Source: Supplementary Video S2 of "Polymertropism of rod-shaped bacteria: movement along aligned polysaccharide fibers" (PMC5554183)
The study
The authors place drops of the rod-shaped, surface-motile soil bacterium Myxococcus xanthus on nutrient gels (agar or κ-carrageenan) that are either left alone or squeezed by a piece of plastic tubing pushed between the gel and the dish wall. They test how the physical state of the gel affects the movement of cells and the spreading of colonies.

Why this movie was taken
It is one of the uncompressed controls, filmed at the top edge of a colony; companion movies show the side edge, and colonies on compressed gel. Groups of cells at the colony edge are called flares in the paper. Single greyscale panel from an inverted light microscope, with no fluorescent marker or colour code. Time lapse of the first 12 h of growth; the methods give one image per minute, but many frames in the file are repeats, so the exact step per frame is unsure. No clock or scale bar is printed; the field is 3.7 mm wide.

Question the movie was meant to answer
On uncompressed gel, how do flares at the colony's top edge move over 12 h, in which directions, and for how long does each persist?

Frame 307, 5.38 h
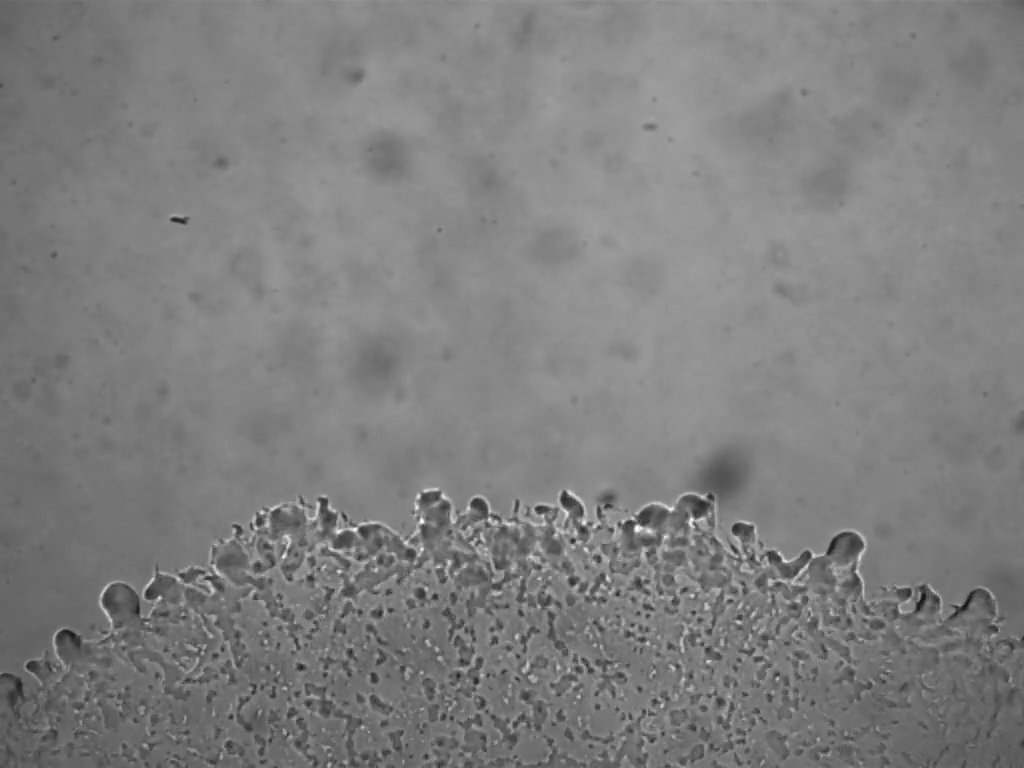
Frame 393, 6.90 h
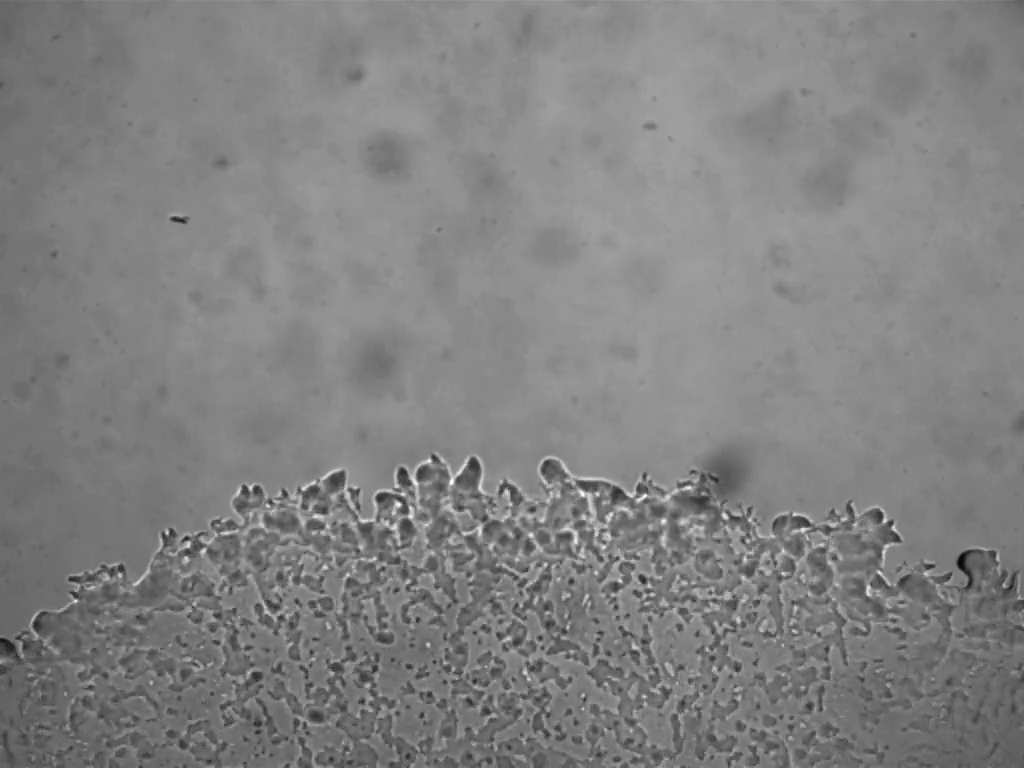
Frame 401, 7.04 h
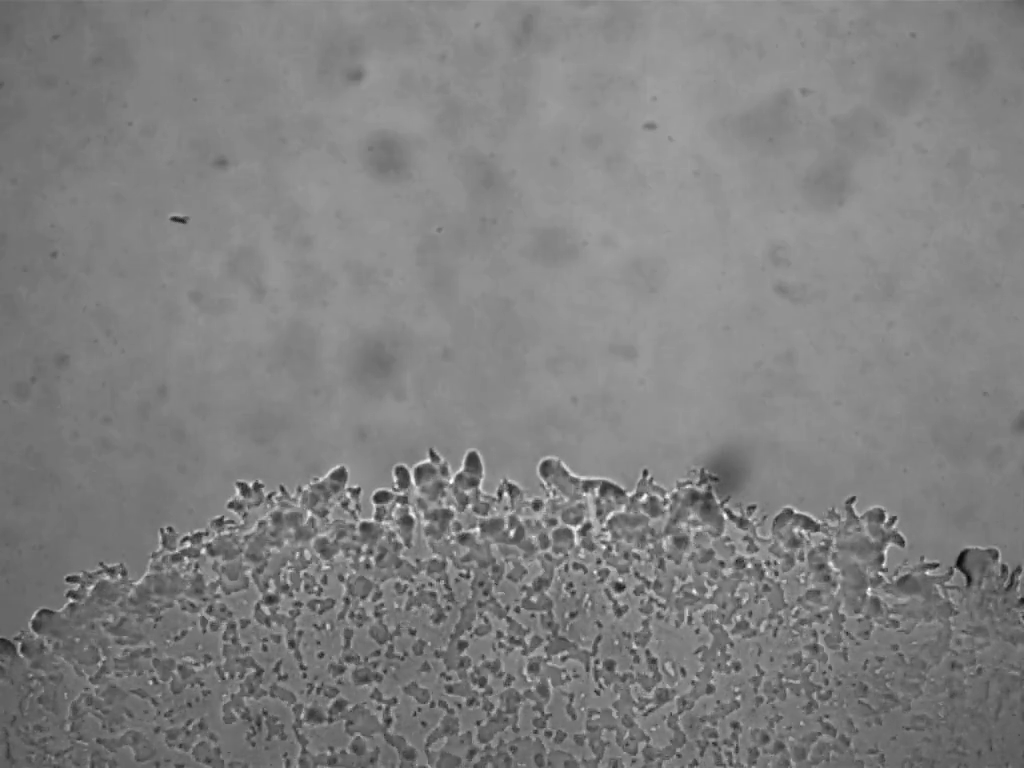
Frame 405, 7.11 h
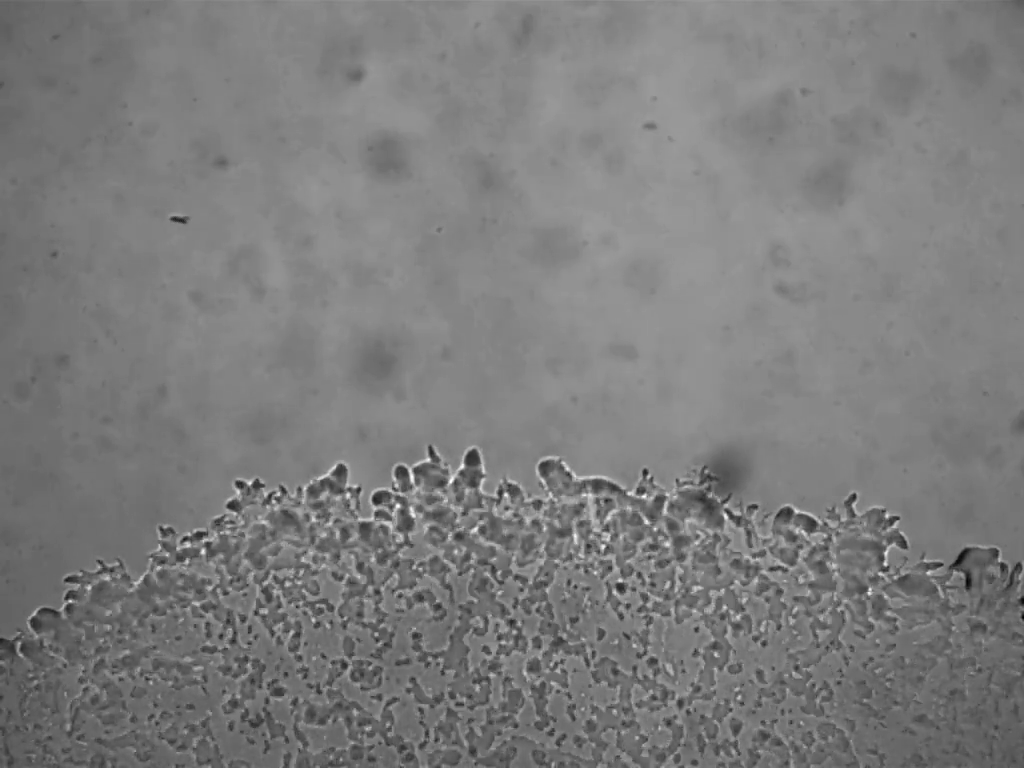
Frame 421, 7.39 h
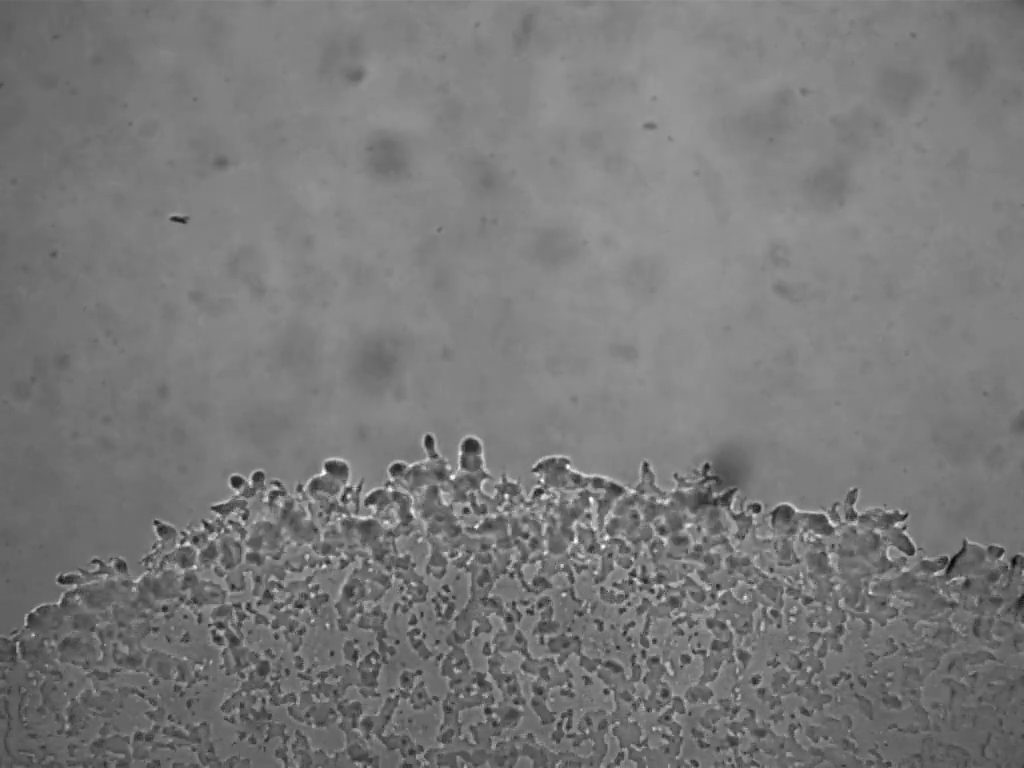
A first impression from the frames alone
The colony may respond to embedded bodies: a lasting dark patch and a twiggy rosette form where it overran two of them. The frames show a small speck just ahead of the crest that is overrun at about 5-6 h and then hard to see. From about 8.6 h a larger, blurred, oblique dark patch occupies the same place and stays there to 12 h, while clumps around it rearrange. At the larger oval body, cells form a dark, radially branched, twig-like cluster, clearest at about 9.0-10.3 h, and the site stays dark afterwards. My notes dismissed these bodies as debris. It is established that M. xanthus can follow stress in a gel, and an object pressing on or buried in the gel can create local stress. Cells may therefore be collecting around or aligning with small stress fields even in this nominally unstressed control. A simpler reading is that the bodies or their shadows darken whatever cells lie over them.

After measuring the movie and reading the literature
Dark patches are shadows, not bacteria gathering
The dark patch and dark twig-like cluster that seem to form where the bacterial colony overruns two marks are mostly the marks' own shadows seen through the cells, and the larger mark is very probably dirt in the microscope, because it sits at almost the same place in a movie of another colony and stays put there while the gel drifts.

A Myxococcus colony on unstressed gel passes a small speck and a larger blurred oval. The first reader saw a lasting dark patch at the speck and a twiggy rosette at the oval, and wondered whether cells sense stress around objects in the gel. The dark features are in the pixels. The biological reading fails, more firmly for the oval than for the speck.

The oval is almost certainly not in this gel. Another colony's movie, S3, has the same oval 3-4 pixels away, and 9 of 24 background blobs recur there at that offset, against 0 of 101 displaced positions. In S3 several marks drift 3-5 pixels with the sample over 12 h while the oval moves under 1 in the other direction. Dirt in the light path is the natural inference, and it cannot strain gel.

The strands there are real cells, darkened by a shadow that keeps 77-99% of its strength. Branched edges are common: contour length at the oval ranks 13th to 49th of 58 windows, and the paper's Supplementary Fig S1A shows them on uncompressed gel. Adding the oval's shadow to twiggy sites elsewhere gives similar dark clusters by eye. Against this, strands at the oval are rather radial, at or above the 95th percentile in 5 of 10 frames; a site without the oval scores higher, and with no object there the alignment is taken as chance.

The speck seems to be in the sample, since it moves with sharp marks and is absent from S3. Its late patch is within 3 pixels and near original strength in 9 of 9 windows, and division brings the late site from z -3.3 to -0.2. The awkward facts are that the shadow could not be seen for part of the passage, reaching 0.01 at frames 451-474, and that fits allowing blur make the late patch 1.45-1.65 times as strong. I infer that the curved colony edge scrambled the shadow until flatter cells lay above. S3's covered blur dipped and recovered, but only to 0.59, so this cause is weakly backed and untested.

Limits: one speck and one oval; the comparison marks overrun in S3 and S4 are two, on compressed gel; no depth data; imperfect shadow removal at the oval. A slight thickening of cells at the speck is not excluded. The paper does not report embedded bodies in the parts read, and searches found no matching study.

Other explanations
1. Cells sense gel stress around the oval: about 1%. For: radial alignment at or above the 95th percentile in 5 of 10 frames, all one event. Against: oval recurs in S3 and ignores sample drift.
2. Cells collect at or respond to the speck: about 4%. For: it moves with the sample, does not recur in S3 (r 0.19), was lost then reappeared, and blur fits give slope 1.45-1.65. Against: same place and near its original strength in 9 of 9 late windows; division returns the late site to average.
3. A real branched cluster at the oval by chance: the strands are real cells, but twigs are as common elsewhere and Supplementary Fig S1A shows branched uncompressed edges. This is part of the best explanation.
4. Dark flank at the oval's lower left is a thicker layer, or a slightly shifted shadow: cannot be separated.

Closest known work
Nearest opened: PMC5554183 (source; opened in part). Same organism and assay; movement along compression-aligned gel fibres and scored troughs, no local bodies; its Supplementary Fig S1A shows the same kind of branched edge.
PMC4881031 (opened, passages): trail and furrow following, small tendrils at air-surface edges; no test of inert bodies in the passages read.
PMC8570273 (opened, passages): flares on 1.0-1.5% agar; branching and curvature differ between mutants and wild type; no objects.
PMC3824092 (opened; no match for the words searched).
Fontes and Kaiser 1999, cited by the source, was not found by search and not opened. Bead or particle searches returned no matching paper. What is left as new: nothing biological.

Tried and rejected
Speck template matching across movies: a round dark spot matches unrelated specks at r 0.97, so only same-place matching was used. Whole-field registration mixes sample and optical marks, so spots were tracked singly; a first tracking run gave no output. My idea that the colony displaces the oval's shadow a long way was not supported: shifts were 0-4 px. Division alone is not clean at the oval, hence template slopes, strand counts and the added-shadow test.

